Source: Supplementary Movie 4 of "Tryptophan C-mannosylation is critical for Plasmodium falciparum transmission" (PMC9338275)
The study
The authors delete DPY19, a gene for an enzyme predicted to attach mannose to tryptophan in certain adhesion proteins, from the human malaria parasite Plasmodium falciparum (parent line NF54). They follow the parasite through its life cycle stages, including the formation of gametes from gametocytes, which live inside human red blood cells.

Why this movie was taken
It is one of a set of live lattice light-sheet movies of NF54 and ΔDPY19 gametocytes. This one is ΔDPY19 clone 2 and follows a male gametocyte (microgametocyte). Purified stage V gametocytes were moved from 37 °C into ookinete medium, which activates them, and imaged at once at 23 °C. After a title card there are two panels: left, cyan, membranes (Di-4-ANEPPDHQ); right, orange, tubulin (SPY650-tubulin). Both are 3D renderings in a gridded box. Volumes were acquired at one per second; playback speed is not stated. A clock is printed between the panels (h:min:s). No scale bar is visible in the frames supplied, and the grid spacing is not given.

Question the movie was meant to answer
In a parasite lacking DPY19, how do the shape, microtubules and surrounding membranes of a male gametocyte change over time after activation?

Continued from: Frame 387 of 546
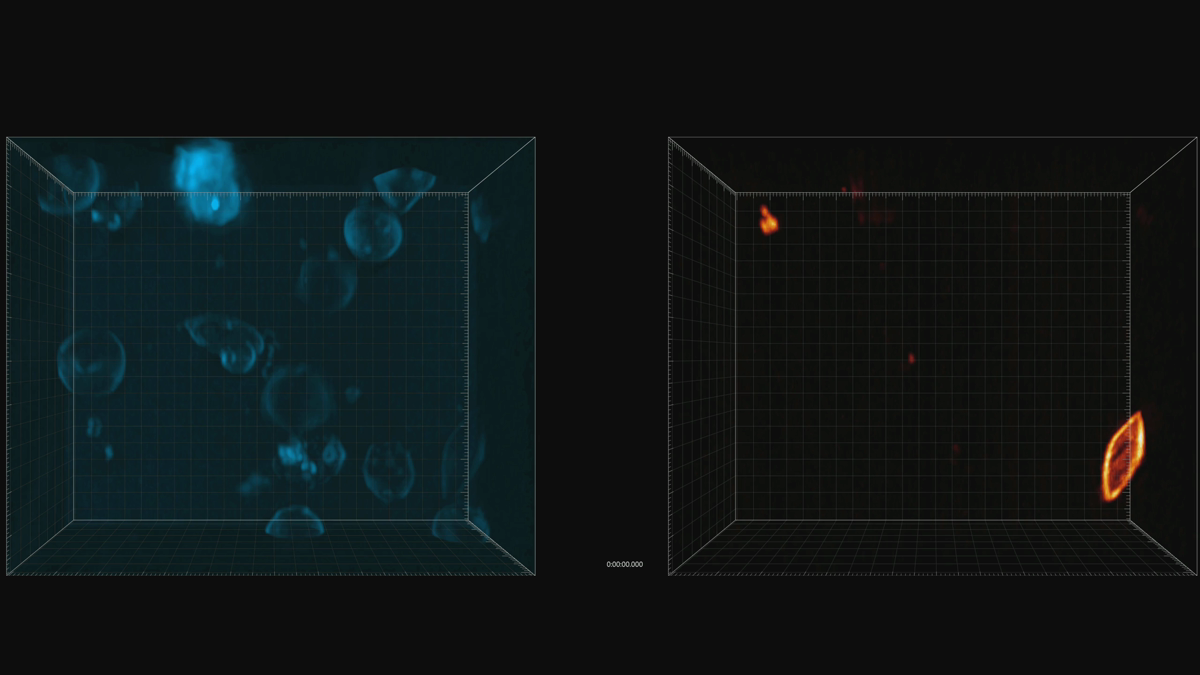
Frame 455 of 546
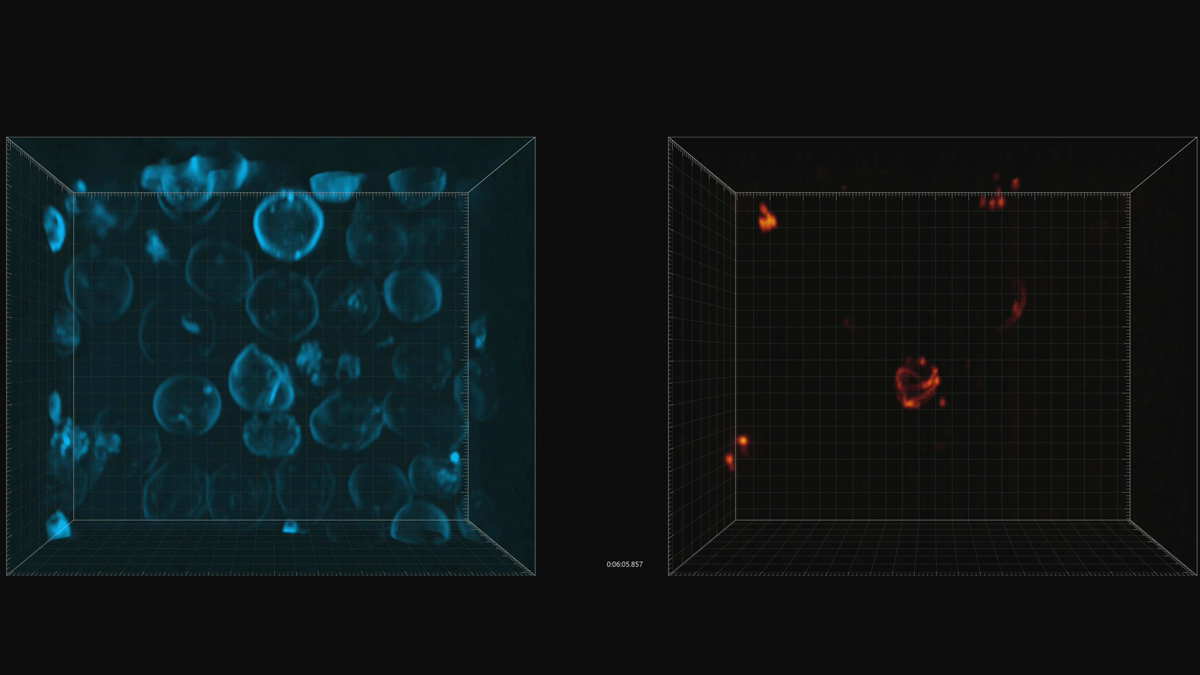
The separated view places axoneme assembly inside the larger lobe, strengthening the reading that this lobe is the ΔDPY19 parasite and the smaller one residual host cell. At about 1 minute it holds a short rod, and at 2 to 3 minutes only scattered spots. A ring of strands appears by 4 minutes and is denser by 6, while a tubulin body elsewhere slowly dims, so dye uptake doesn't explain the gain. Assembly therefore probably accelerates from about 3 to 4 minutes, although rotation affects which strands show. The ring fits axonemes curving around the nucleus, with no DNA marker to confirm it.

Di-4-ANEPPDHQ keeps both lobes closed. Their interface brightens and by about 5 minutes appears as two close lines, perhaps parasite-side and host membranes locally separating, or one folded sheet seen obliquely. The larger lobe's pointed tip at 6 minutes extends past the tubulin ring, again favouring a membrane fold over axonemes pushing outward.

The larger lobe passes from elongated at zero through oval to round at about 1 minute. An NF54 male in this study rounds in under a minute too, so this is probably true rounding at a normal pace, with partial capture at the start adding to the change.

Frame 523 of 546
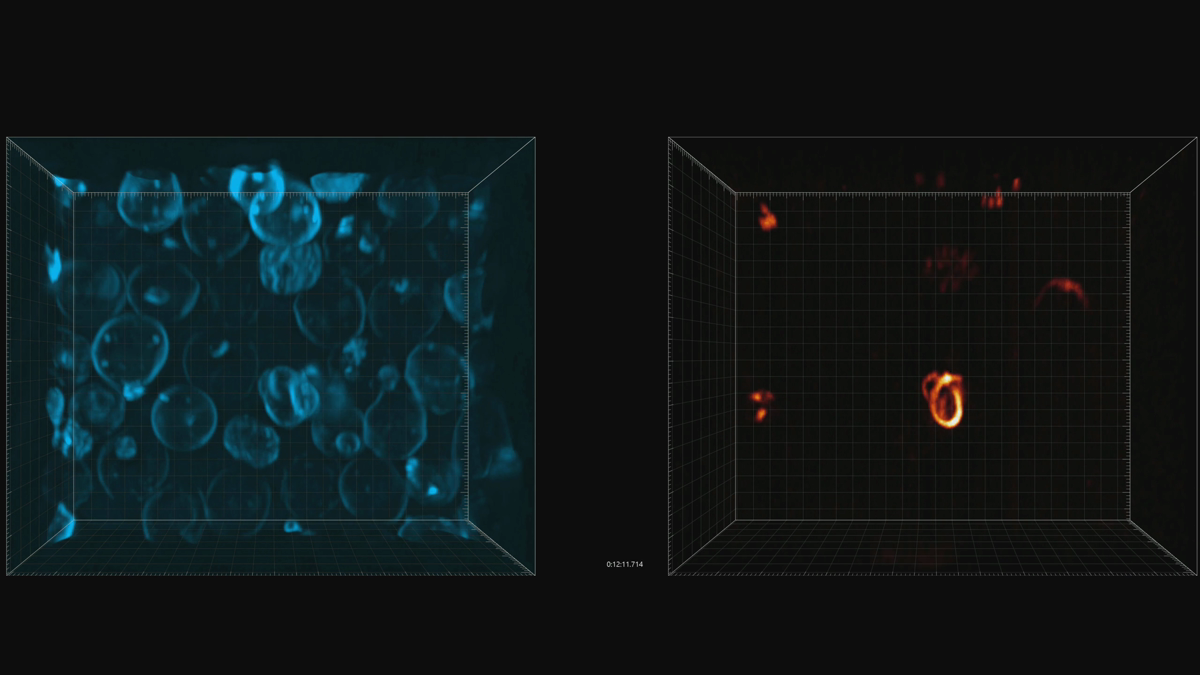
The ΔDPY19 male thickens its axonemes and packs them into a tight coil while its membranes stay closed. At 6:05 tubulin forms a loose ring of strands. By 7 to 8 minutes a nearly straight bundle runs along the interface with the smaller lobe, and from about 10 minutes it appears as a bright closed oval of similar length. Probably one coil turns from edge-on to face-on. Yet face-on it is brighter still, while a tubulin body elsewhere loses about a quarter of its signal, so rotation alone can't explain the gain; more polymerisation or bundling fits.

Di-4-ANEPPDHQ shows the interface as bright, paired lines but no gap in the outer outline at 12:11, about a minute before flagella emerge. Any opening must therefore come late, although earlier vacuole rupture could go unresolved.

A cell entering nearby at 12:11 has closely folded internal membranes coinciding with a cluster of faint tubulin spots. This fits a segmenting asexual schizont, though it needn't be the spotted body seen later.

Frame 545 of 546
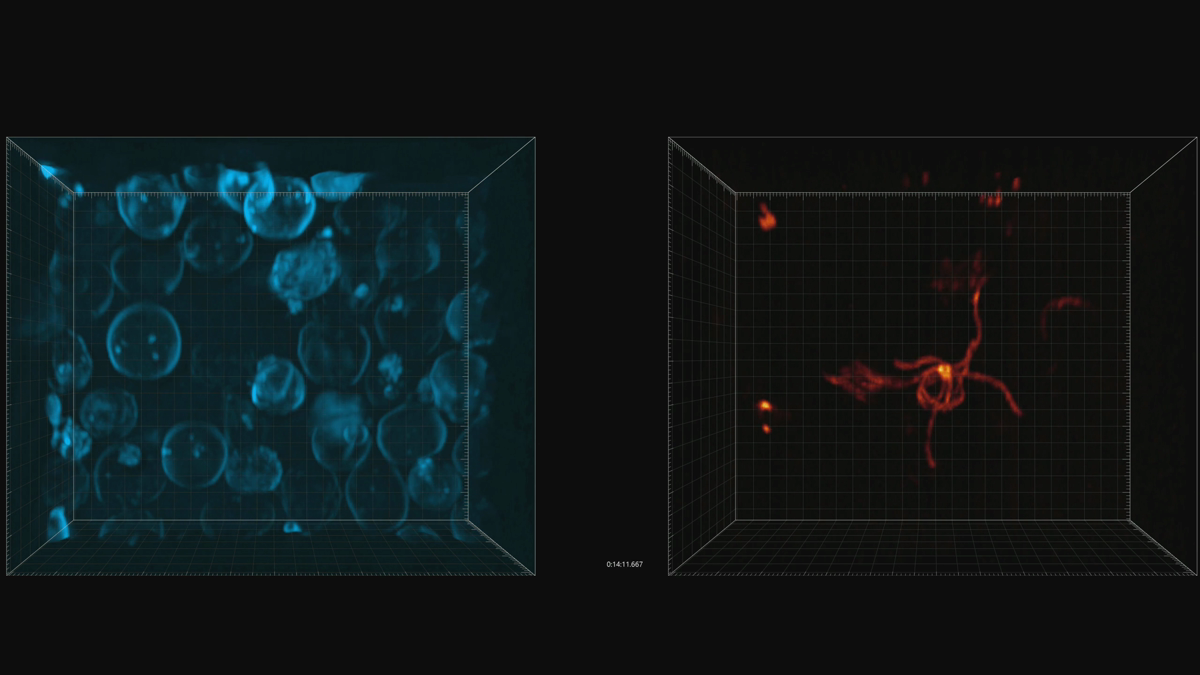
The ΔDPY19 male exflagellates within about half a minute without visibly shedding its envelope. From 12:35 to 13:17 Di-4-ANEPPDHQ shows a folded, pointed outline while the axonemes stay coiled inside. At 13:23 the outline is still closed and pointed as the first flagellum pokes out on the side away from the tip. By 13:29 more flagella fan from a bright focus near the tip, which has shrunk to a blunt knob. The outline stays closed, about 6 µm across, and a bright oblique band, probably the boundary with the smaller lobe, still crosses it at 14:11. No empty membrane sac appears beside the parasite, as it does next to an egressed NF54 male in this study. Axonemes piercing a host membrane that still wraps the body fits best, though no hole is resolved and vacuole rupture can't be timed.

By 14:11 four flagella radiate clearly and the inner loop dims, while neighbouring tubulin spots stay bright; uncoiling therefore explains the loss better than bleaching. The flagellum soon to become the free gamete is smeared into a fan, so it is probably beating hard.

The upper flagellum reaches the mottled cell as that cell shifts, perhaps pushed. Di-4-ANEPPDHQ barely marks the flagella, so gamete plasma membrane remains unconfirmed.

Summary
After activation, a male gametocyte normally rounds up, builds axonemes in its cytoplasm, opens the vacuole and host membranes, and releases motile microgametes. This ΔDPY19 male rounded within about a minute. It began with almost no polymerised tubulin, as an NF54 male does, then assembled a rod that grew to 4 to 5 µm by 1:36, probably its first mitotic spindle. A ring of strands formed by 4 minutes, thickened, and by 10 minutes lay as a tight coil, probably around the nucleus. The first flagellum emerged at 13:23, several more at 13:29, and five radiated by 13:53. One was smeared into a fan at 14:11, suggesting fast beating, and by about 14:20 it was a free microgamete 12 to 13 µm long. From about 16 minutes to 24:53, bends barely changed, four flagella stayed attached, coils remained inside, and no second gamete separated. The membrane outline around the body stayed closed, with inner bands, throughout.

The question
Largely answered for this cell. Without DPY19, the male rounds, builds a probable spindle, and assembles and coils axonemes (frames 31–199), extends flagella (213) and releases one microgamete (247), then stalls (283–357). What is missing is egress of the cell body. The outline doesn't collapse as flagella appear, and an inner band like the old lobe boundary persists (545). The axonemes therefore seem to pierce a host membrane that still wraps the residual body, matching the movie list's "no microgametocyte egress with successful exflagellation", although Di-4-ANEPPDHQ can't separate the layers or show the holes. In NF54 recordings, one male left its red cell within a minute and another partly by about 7 minutes, both before exflagellating. Males that build axonemes but never exflagellate are shown for both lines, so single cells can't give frequencies. A link to MTRAP is plausible: this thrombospondin-repeat protein is needed to rupture the vacuole membrane, and males lacking it form motile axonemes but stay trapped (PMC5104695). Nothing here reports MTRAP.

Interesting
The axonemes beat, then freeze in bent shapes. In an NF54 recording another male's flagella settle similarly by about 14:30 to 20:00, while a different NF54 male still reshapes its flagella about four minutes after they emerge. The stall is therefore more likely light damage, taxane-based dye or lost ATP than missing DPY19; phototoxicity commonly cuts short such imaging (PMC8853644). Label-free imaging of both lines, with varied light and dye doses, would test this.

Flagella emerge on two sides, one alone and several from a bright focus near the membrane tip. An NF54 male also extends flagella from both ends, so these may be the two basal-body poles; overlapping strands could look alike. Separate markers for basal bodies, vacuole membrane and red cell membrane, imaged through 13:00–13:30, would show whether each axoneme makes its own hole.

Bright microtubule sheaths mark gametocytes that are probably not this male's kind: one at clock zero and a tapered one near 25 minutes (frame 357). They are likely females or immature cells, since an NF54 female carries a similar shell and an NF54 male doesn't. Sex-specific reporters would confirm this.

